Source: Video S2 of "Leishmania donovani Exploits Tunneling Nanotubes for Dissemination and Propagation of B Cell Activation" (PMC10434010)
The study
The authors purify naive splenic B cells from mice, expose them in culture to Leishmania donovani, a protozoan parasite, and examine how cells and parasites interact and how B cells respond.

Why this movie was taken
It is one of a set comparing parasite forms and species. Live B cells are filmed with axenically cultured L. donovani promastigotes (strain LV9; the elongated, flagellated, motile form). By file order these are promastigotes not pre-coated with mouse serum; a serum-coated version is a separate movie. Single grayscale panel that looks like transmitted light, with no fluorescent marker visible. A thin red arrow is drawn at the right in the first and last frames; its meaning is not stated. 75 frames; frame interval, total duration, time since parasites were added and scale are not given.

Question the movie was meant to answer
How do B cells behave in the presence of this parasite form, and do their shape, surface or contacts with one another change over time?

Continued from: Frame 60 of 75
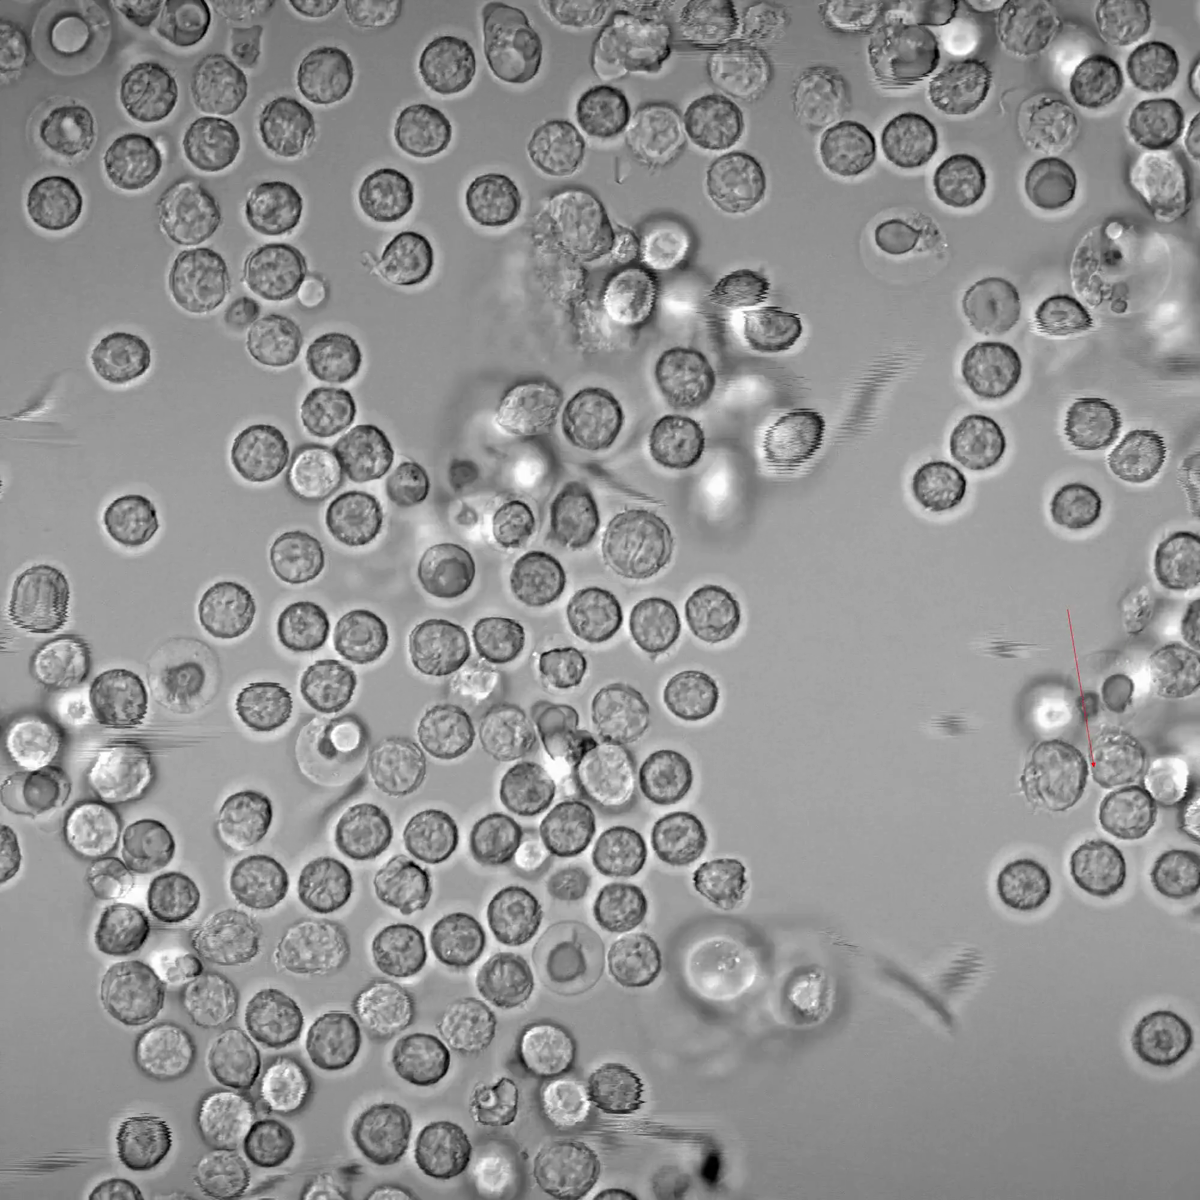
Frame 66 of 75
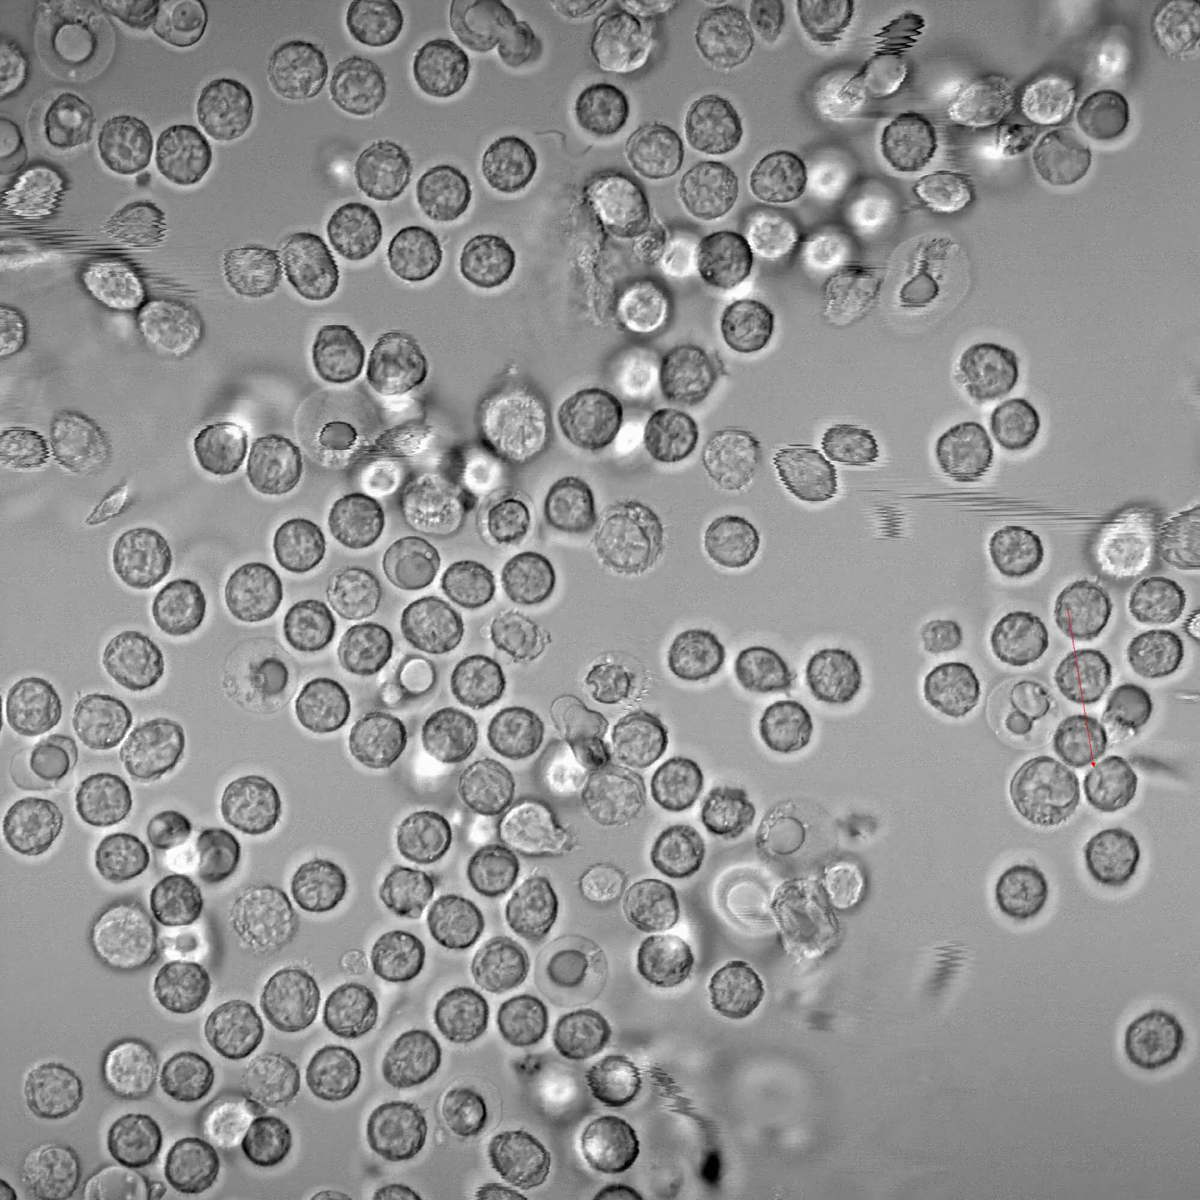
Parasite stirring is returning B cells to the gap. Several move in from its upper and left sides, some forming a small, changing group in the middle. The lower part, where two parasites kept swinging for most of the interval, stays emptier, which supports local clearing by beating. Meanwhile, fresh streaks at the upper left scatter B cells and open another space.

A few contacts resist this. Three B cells above the left bank stay together, and the granular patch narrows to a strand but keeps the same large cell and raised neighbour, suggesting sticky debris. The granular cell at the right has mostly new neighbours, weakening my earlier case for cohesion there.

The changeable B cell below the fixed one, now with parasite-like streaks nearby, becomes smoothly triangular, then tapered, then nearly round. It had been changing before those streaks came close, so they are unlikely to be the only cause. The tufted cell beside it shows fine projections again. Just below, a shrunken, irregular cell sits in a faint envelope that was visible earlier and comes and goes with focus, so it was already dying. Most B cells remain round.

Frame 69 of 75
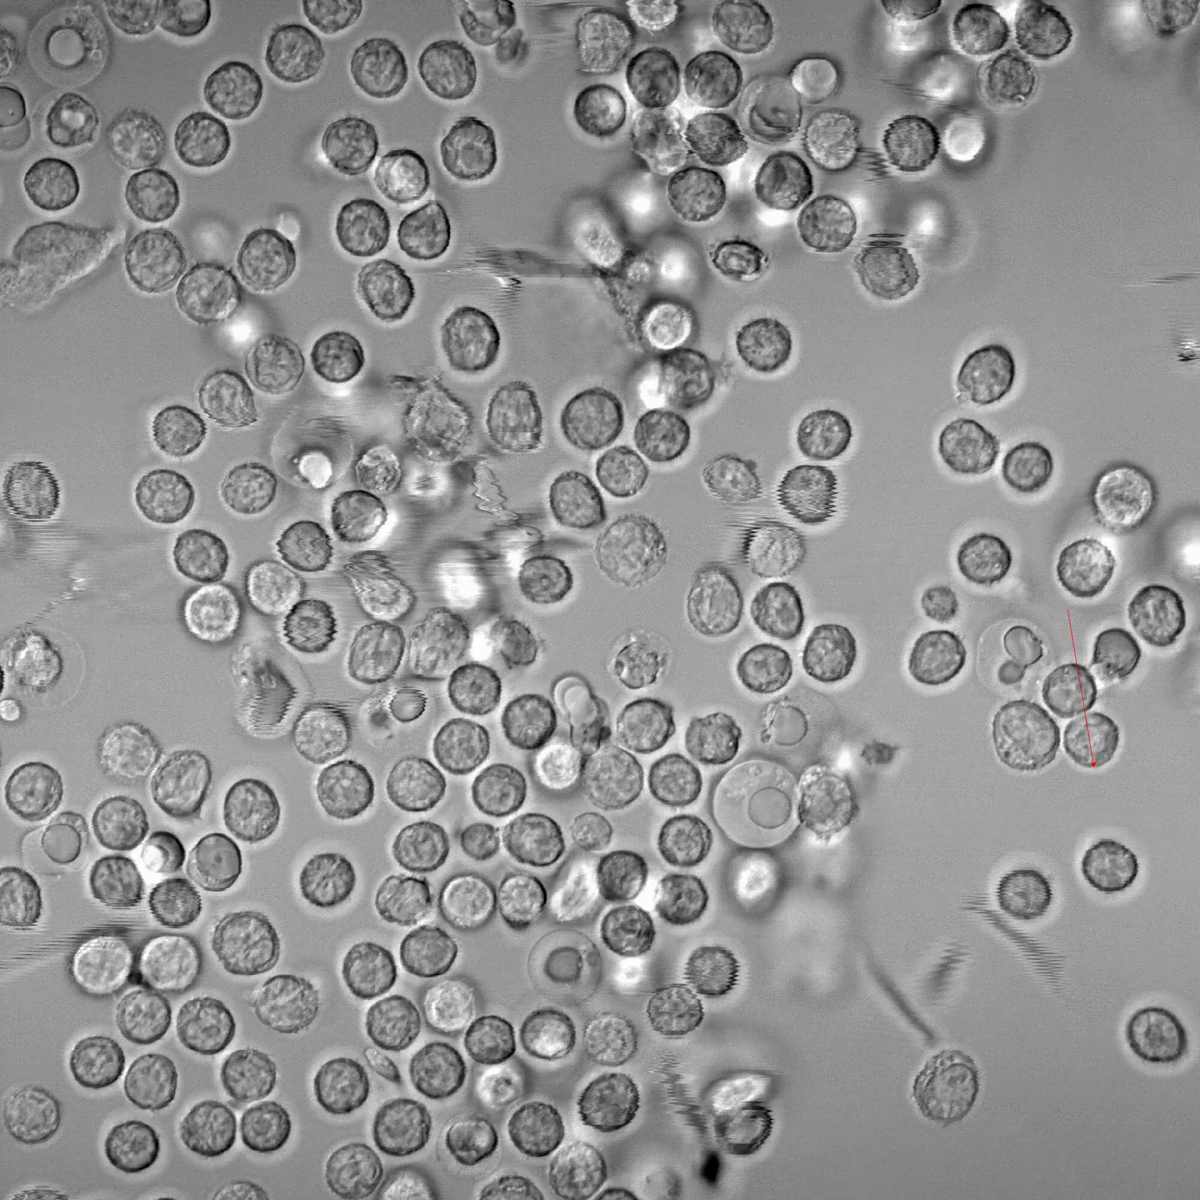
Parasites now seem to pull on cells and debris, not only stir them. In the gap's lower part, a large, probably B cell drifts in, comes into focus and moves farther from the bank. A blurred promastigote then lies with its tapered end against it, consistent with flagellar-tip attachment, though one view cannot exclude overlap; the cell stays nearly round. Nearby, another parasite keeps beating at its fixed spot.

Streaks repeatedly sweep beside the granular patch and finally converge on it. A parasite snagged there could explain why the patch stays compact, although its large neighbour is displaced or lifted.

Just below, the B cell with a small side tuft keeps it throughout. It is probably the cell in this place that has smoothed and re-formed projections before, which favours its own membrane over stuck debris. A late burst stretches cells in the left bank, too briefly to show polarisation. A ballooned cell there turns irregular in the same burst, with a scan-serrated remnant, so it was probably jolted rather than collapsing. The broad, tapered body at the left margin drifts in, so it is not a B cell seen spreading.

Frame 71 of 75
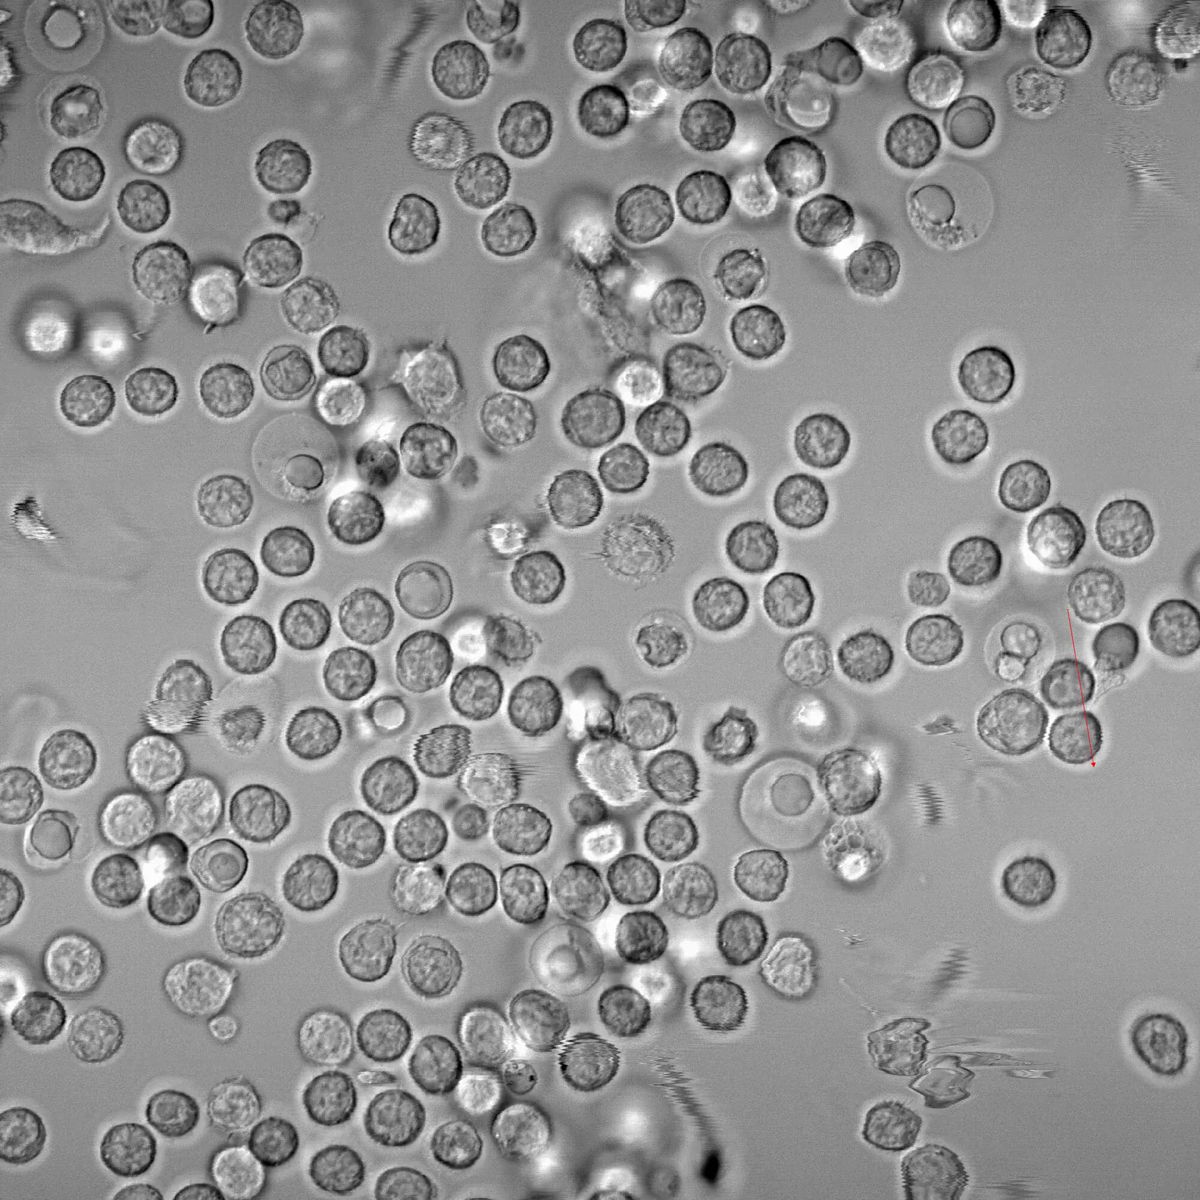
Parasite pulling on the large cell in the gap proves brief at most. The tapered promastigote is gone from its side by the next view, and the cell stays round. Another parasite keeps beating at its fixed spot nearby, then two cells beside it appear torn and smeared. That is probably violent displacement during the scan, not rupture. The left bank behaves similarly: a burst stretches several B cells grossly, but afterward that bank holds mostly round cells, beside a newly emptied margin.

The granular patch stays put after its streaks leave, weakening my idea that a snagged parasite holds it. The tufted cell below also keeps its tuft, and a granular cell to its left keeps ragged projections, so a few surfaces differ lastingly.

At the cluster's right, a slightly bumpy B cell becomes lobed and apparently smaller, suggesting death or injury, with no parasite visibly attached. The large ballooned cell at the upper right had only dropped out of focus for a moment; its intact envelope and remnant were there long before, so it is not newly lysed.

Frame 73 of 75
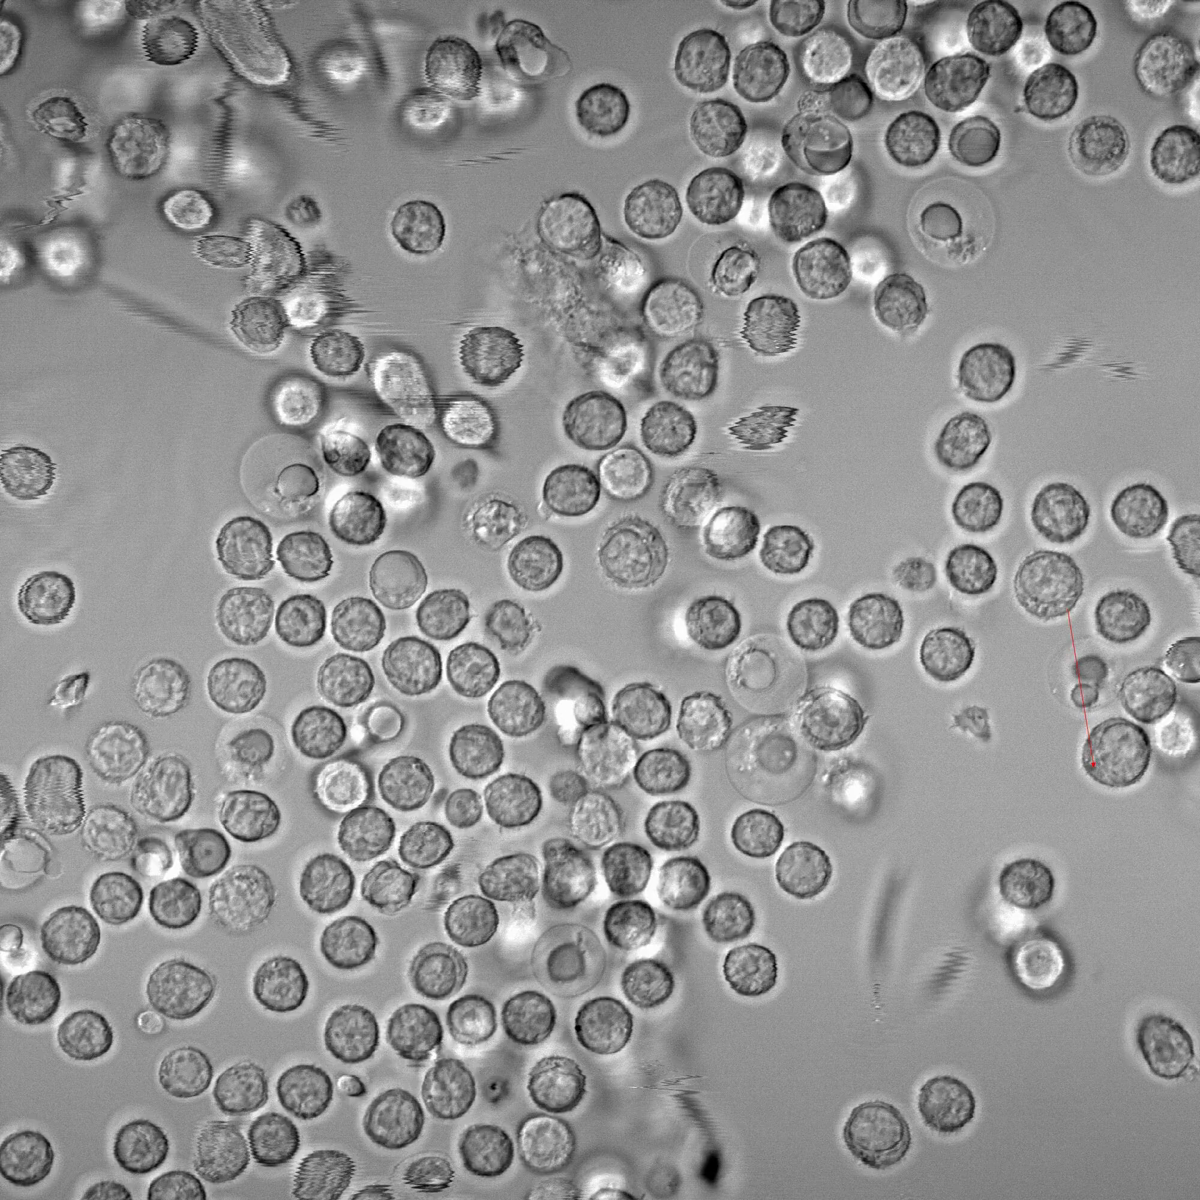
Parasite stirring now clears the upper left. The B-cell chain there survives at first, then most of it disappears from the left side as beating streaks arrive and cells pile up, some lifted out of focus. A long, straight, blurred filament runs into the pile, beside cells stretched to a pear shape. It could be pulling on them, but this is a single view.

In the gap, round B cells lie near where two had looked torn, supporting displacement rather than rupture. A parasite still beats at its fixed spot, with another blurred spindle nearby.

Near the centre, one B cell grows a smooth tail, then becomes irregularly oval as its neighbours crowd in, so pressure or brief polarisation could explain it. The lobed cell I took for dying probably becomes rounder, though still crinkled, which weakens that reading.

A raised, already ballooned cell comes into focus against the large ghost, which keeps its round and vesicle-filled neighbours. Sticky dying membranes may hold this group. The granular patch broadens again, as loose, flexible debris would.

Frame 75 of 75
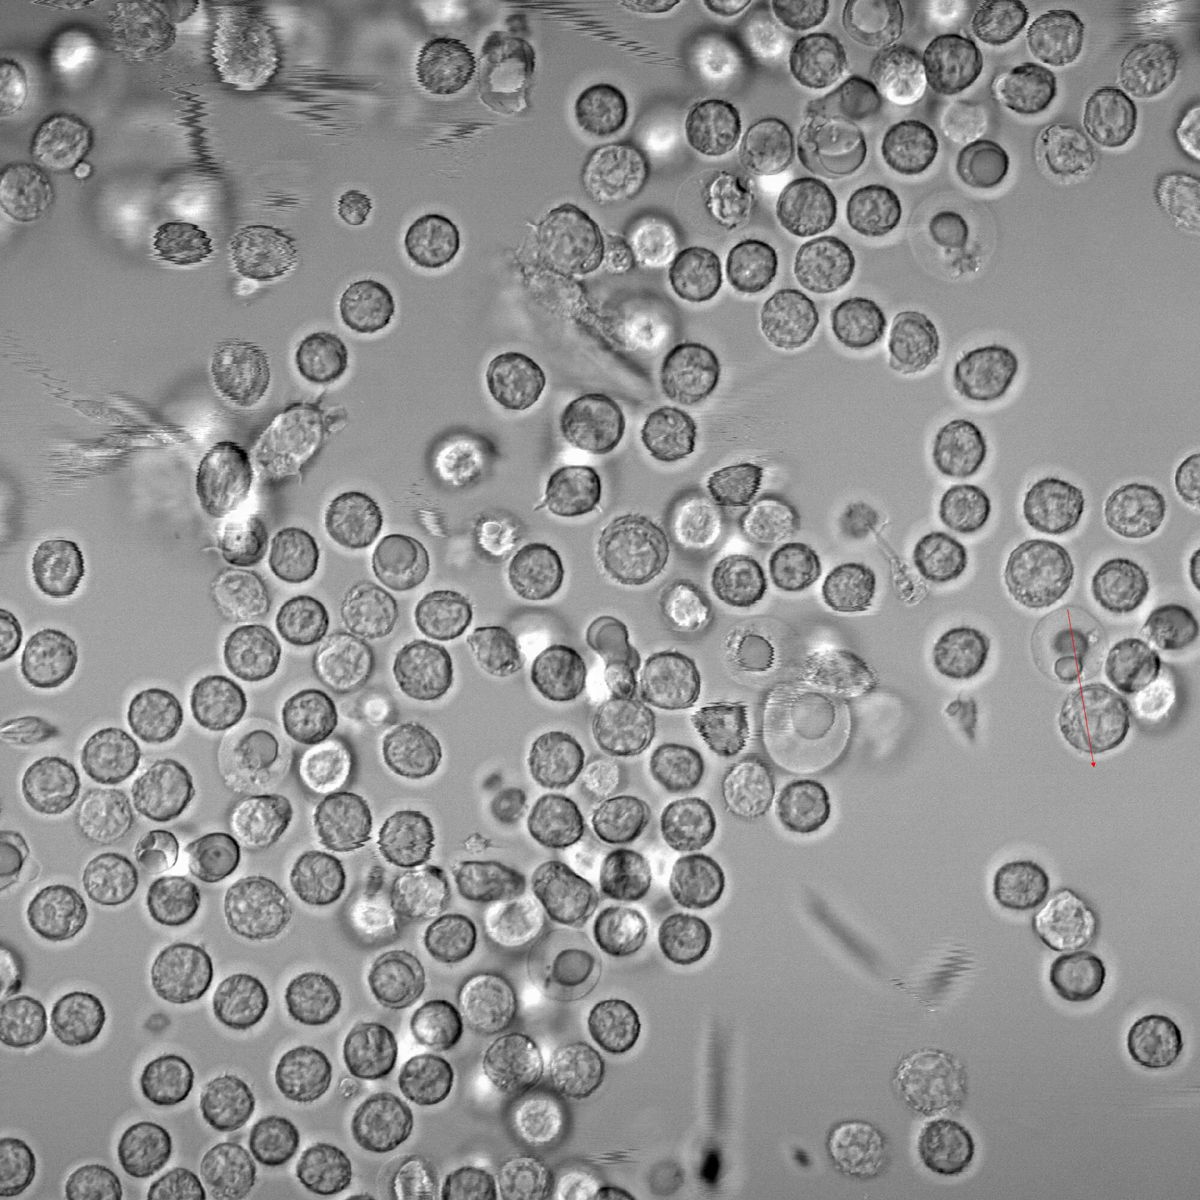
By the end, the system is still a mostly loose B-cell layer that parasites stir and locally tug, without visible collective activation or growing clumps. Most B cells remain round. Streaks persist at the emptied upper left, while a fan of them at the cluster's left edge comes to converge on two stretched B cells. Promastigotes joined by their flagella are a possible source. The paler cell keeps an elongated, ragged form, so pulling seems likelier than scanning alone.

Right of centre, a thin stalk comes to link a small dark body to a tapered, granular one as they shift. A promastigote holding debris by its flagellum would fit, strengthening the case for attachment. In the gap, one spindle swings while another stays in place, as tethered parasites would.

The granular patch narrows again beside a slender, possibly parasite body, reviving the idea of snagging. The changeable B cell below the fixed one is nearly round but bears two thin spikes, so its surface is still active. Lower down, two crowded B cells stay elongated, leaving pressure or local polarisation possible. A large ghost at the left disappears, but rupture cannot be distinguished from displacement.

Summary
Naive splenic B cells lay as loosely settled, mostly round cells, while motile Leishmania promastigotes supplied most of the visible mechanical work. No frame interval is given, so times are frame numbers. Beating parasites were probably already among crowded B cells at frame 1. The B cells flattened into a layer (10), restacked (14) and dispersed again (15–16). A gap opened at 19 and refilled by 25. A second clearing at the lower right raised its cell-free share from about 40% at 43 to 80% by 49–58, with two parasites swinging nearly in place; B cells partly returned by 64–66, while new stirring emptied the upper left by 73–75. This fits flagellar flow and pushing, with some attachment: one parasite kept an end against the same B cell at 28–31. Amid this, two B cells in the central row remodelled repeatedly without moving far. A minority were swollen and lysed-looking from the start; their thin envelopes faded and returned with focus, so no rupture was clearly seen. A granular sheet, present early, vanished in the pile-up near 25, and a similar patch appeared nearby at 29.

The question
Partly answered. Most contacts between B cells changed constantly because parasites moved the cells, and no growing aggregate formed by 75. One small central neighbourhood was the exception, keeping several members from about 27 to 75. Most B cells stayed round even beside parasites (3–10, 28–31, 53). A few did not. One cell repeatedly elongated, lobed and rounded between 27 and 75, reaching 1.6 times as long as wide, while the B cell above it never exceeded 1.2. Its other neighbour formed, lost and re-formed fine projections (26–28, 32–34, 49–53, 62–71). A left-bank cell tapered and rounded (53–60). These outlast scan distortion and probably reflect the cells' own membrane activity, though injury or pulling remain possible. In companion films from the study, B cells stay round while attached to flagellated parasites that swing them about, so B cells can be carried without deforming. Without timing, exposure history, a parasite-free control or activation markers, the movie cannot show whether parasites caused the shape changes or the deaths.

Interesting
1. Some parasites beat at nearly fixed spots (below the cluster at 1–15, in the gap at 45–75), and B cells stayed sparse around the latter. They may be anchored by flagellum or body and clear cells by flow. Fairly confident of the tethering, less of the cause. Test with high-speed imaging, tracer beads and immobilised parasites.

2. A round B cell above the cluster centre stays within about a tenth of its diameter from 8 to 60 and is still there at 75, while the cell below it keeps changing shape and a third grows and loses projections. Cells in the same flow thus behave differently, which suggests individual adhesion and activity states. Confident of the persistence, moderately of the cause. Test by interference reflection microscopy, integrin blockade, actin imaging and a parasite-free control.

3. Ballooned cells can keep a thin envelope around a compact remnant for long periods; one below the cluster is probably the same from 14 to 75, and apparent losses elsewhere at 19 and 24–25 were reversed later. This suggests an arrested late stage of death. Confident of persistence; the death pathway is unknown. Test with annexin V, a membrane-impermeant DNA dye and caspase inhibition, with and without parasites.

